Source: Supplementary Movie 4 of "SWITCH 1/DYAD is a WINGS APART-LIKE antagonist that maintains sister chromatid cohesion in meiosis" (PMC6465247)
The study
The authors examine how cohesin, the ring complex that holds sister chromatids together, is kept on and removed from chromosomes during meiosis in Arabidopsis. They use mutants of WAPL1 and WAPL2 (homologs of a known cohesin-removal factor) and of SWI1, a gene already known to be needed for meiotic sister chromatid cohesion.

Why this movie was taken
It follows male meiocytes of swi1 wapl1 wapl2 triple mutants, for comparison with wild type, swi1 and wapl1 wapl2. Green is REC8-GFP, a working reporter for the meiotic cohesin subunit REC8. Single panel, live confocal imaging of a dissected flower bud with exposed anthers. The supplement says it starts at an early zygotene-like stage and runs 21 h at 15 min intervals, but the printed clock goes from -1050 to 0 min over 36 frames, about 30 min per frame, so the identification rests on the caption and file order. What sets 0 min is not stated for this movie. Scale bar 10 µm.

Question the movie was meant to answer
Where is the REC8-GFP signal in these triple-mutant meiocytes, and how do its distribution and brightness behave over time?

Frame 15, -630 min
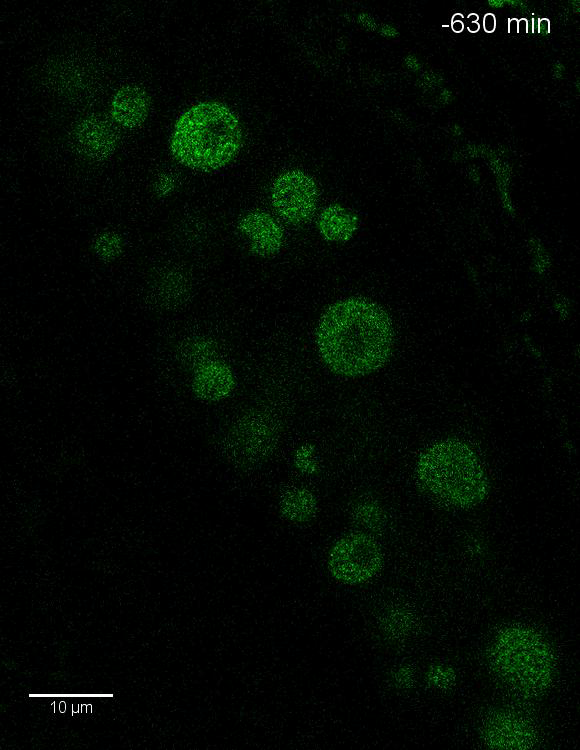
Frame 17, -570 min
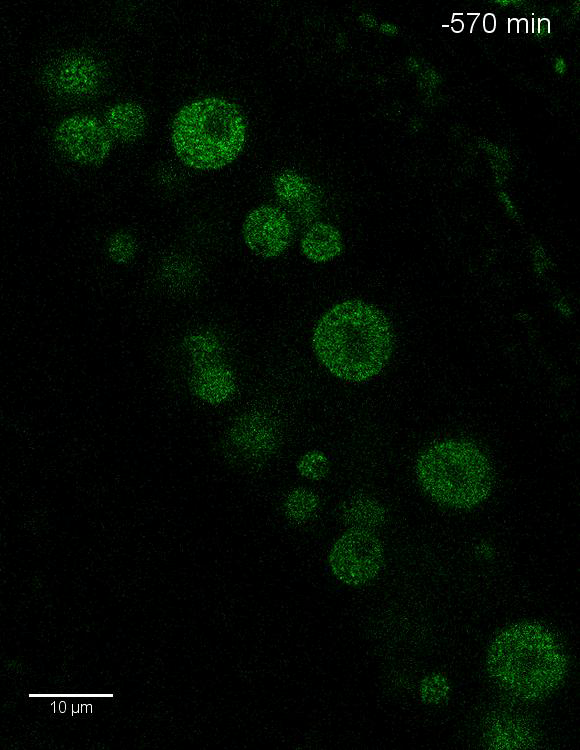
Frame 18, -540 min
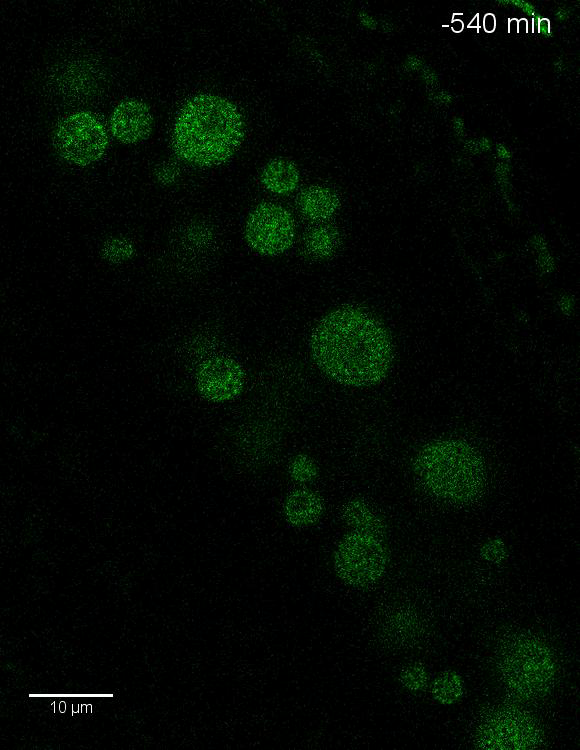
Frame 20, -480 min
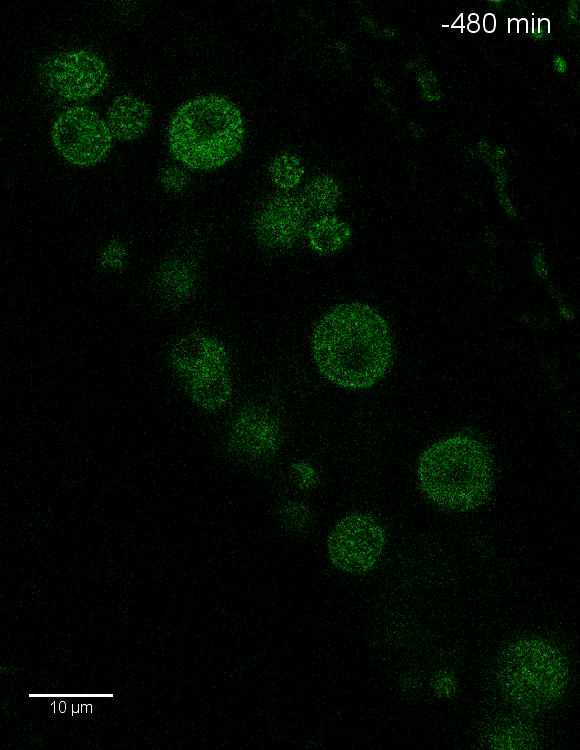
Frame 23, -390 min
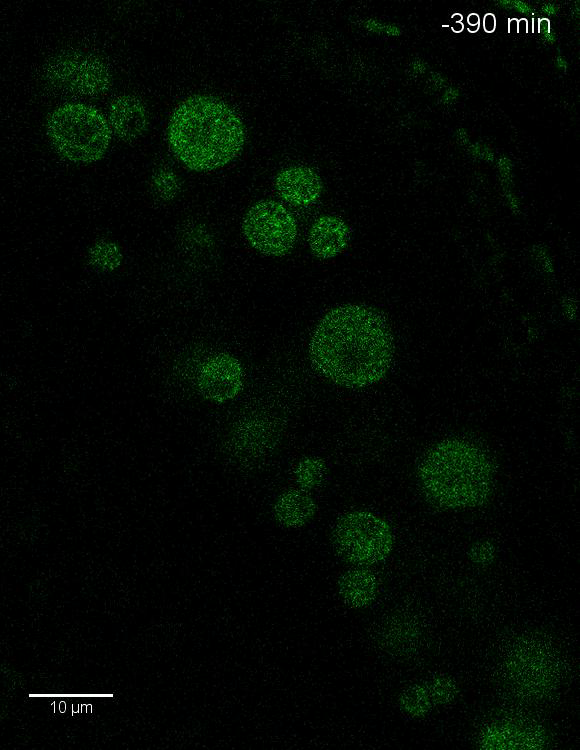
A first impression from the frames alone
Several separate REC8-positive nuclei seem to pool their chromosomes on one metaphase I plate. Frames: the cluster shows three or more sharp nuclei of unequal size (clearest at frames 23 and 31), each with its own rim of REC8 threads. At frame 36 one plate about 10 µm long stands in their place within one haze. The leading-end group, at least two nuclei plus a smaller one, is likewise replaced by a single plate. Inference: these are multinucleate meiocytes, and one spindle collects all the chromosomes once the envelopes break down. Possible sources are faulty premeiotic mitosis or cytokinesis, or nuclei moving between meiocytes (cytomixis). The background describes none of this. If the cells are multinucleate, pairing partners may sit in different nuclei, which matters for interpreting this genotype. Against it: one optical plane, 30 min gaps and no cell borders, so some nuclei may belong to neighbouring cells or have left focus.

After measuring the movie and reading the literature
Some cells' several nuclei give one chromosome plate
In one anther of a cohesin-regulation mutant, two cells entering meiosis appear to hold several unequal nuclei instead of one, and in both a single line of chromosomes stands in their place when division begins.

Not testable here: cell walls, spindle number, ploidy and other focal planes. One anther was filmed, and the decisive step falls between its last two frames.

Arabidopsis male meiocytes normally enter meiosis with one round nucleus each. In this swi1 wapl1 wapl2 anther, small and large REC8-positive nuclei sit side by side, and they are already separate in frame 1. Their sizes vary far more (CV 0.40) than in five movies of other genotypes (0.14-0.22). Close spacing alone is not unusual, since one of those movies shows it too.

Two of the two groups named by the first reader behave as described. The cluster has three or four nuclei of about 4-6.5 um, with separate rims of threads at frames 30-31, and a 9.8 um plate at frame 36. The lead group has two or three nuclei and ends in a 10.9 um plate. At frame 35 one part of the cluster is compact while another still has a threaded rim. That fits nuclei out of step in one cell, but also two cells out of step.

Haze released at envelope breakdown outlines cells in frame 36. My first test started from the plates and gave nearly complete containment, which its design favours. A test without that help is weaker: 0.74-0.95 of the cluster's earlier nuclear area, and 0.75-0.90 of the lead group's, lies in the matching territory, falling further at a stricter level. Yet the lowest haze between nuclei of one group (6.0 and 6.6) stays above that between cells (2.5-4.5). I therefore think these two cells are multinucleate (0.82), and one plate per cell is likely (0.7 given that), though a second plate outside the plane is not excluded. A third outlined cell has one large nucleus and one small one beside it. I make no claim for the rest of the anther.

The source is unknown. Summed in-focus volume and plate signal resemble those of one nucleus, slightly favouring a split complement over added nuclei, but these are single slices.

The paper uses the movie only for REC8 retention and shows single triple-mutant nuclei in Fig. 5b. Fig. 1 and Supplementary Fig. 14 do not show the phenomenon. Syncytial cells upstream of meiosis are known, nearest in MSH2-silenced tomato. What is new is the live sequence in this genotype, in two cells. It may be a peculiarity of this plant. Counting nuclei per cell with membrane and tubulin markers in several triple-mutant plants would decide.

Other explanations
1. Neighbouring cells each with one nucleus, some leaving focus. For: one plane, focus jumps, two patches out of step at frame 35, unseeded containment below 1. Against: no haze minimum inside either group reaches the between-cell level. 0.15.
2. Slices through one lobed nucleus. Against: up to four complete outlines in one frame. 0.03.
3. Several nuclei in one cell, but more than one plate, the others out of plane. For: one plane, lead signal lower at the end. Not excluded; 0.25 given multinucleate cells.
Sources of the nuclei, if multinucleate:
4. Split complement from faulty premeiotic mitosis or nuclear fragmentation, 0.5.
5. Failed premeiotic cytokinesis, 0.3. Known to give syncytia; predicts extra nuclear volume, which single slices cannot rule out.
6. Nuclei moving between meiocytes, 0.1. No crossing noticed by eye; said never detected in Arabidopsis meiosis.
Separately, cause could be this plant or sample, not the genotype, 0.45: one anther only, and Fig. 5b shows single nuclei.

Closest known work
Nearest opened: PMC6508528, MSH2 silencing in tomato: syncytial root cells, tetraploid meiocytes, proposed fusion of nuclei before meiosis; it cites De Storme 2013 (not opened) for Arabidopsis cell-plate mutants. Same: several nuclei per cell upstream of meiosis. Differs: nuclei fuse earlier; no unequal prophase nuclei followed live to one plate.
PMC8138938 (opened): tobacco nuclear migration; binucleate meiocytes known but rare, and said never detected in Arabidopsis meiosis.
PMC6559805 (opened): live REC8-GFP; possible micronuclei in tam, rarely before envelope breakdown.
PMC4102442 (opened): wapl1 wapl2 root mitoses show segregation defects; polyads after meiosis. Passages read do not describe several prophase I nuclei.
Left as new: the live sequence, several unequal REC8-positive nuclei then one plate, in 2 cells of one swi1 wapl1 wapl2 anther.

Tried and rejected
Withdrawn from the first version: "most meiocytes", since only three cells could be outlined at metaphase; and 99-100% containment as the main evidence, since that test was seeded from the plates. Repeating it without seeds gave weaker numbers. "Signal is conserved" is also withdrawn as evidence, because focus changes move it by a third. The first size comparison counted anther-wall plastids and was replaced by one inside locule outlines. Cell borders were not resolved in the time projection. The "small" and "mid" territories of a check are not reliable: the mid one ran over several cells.

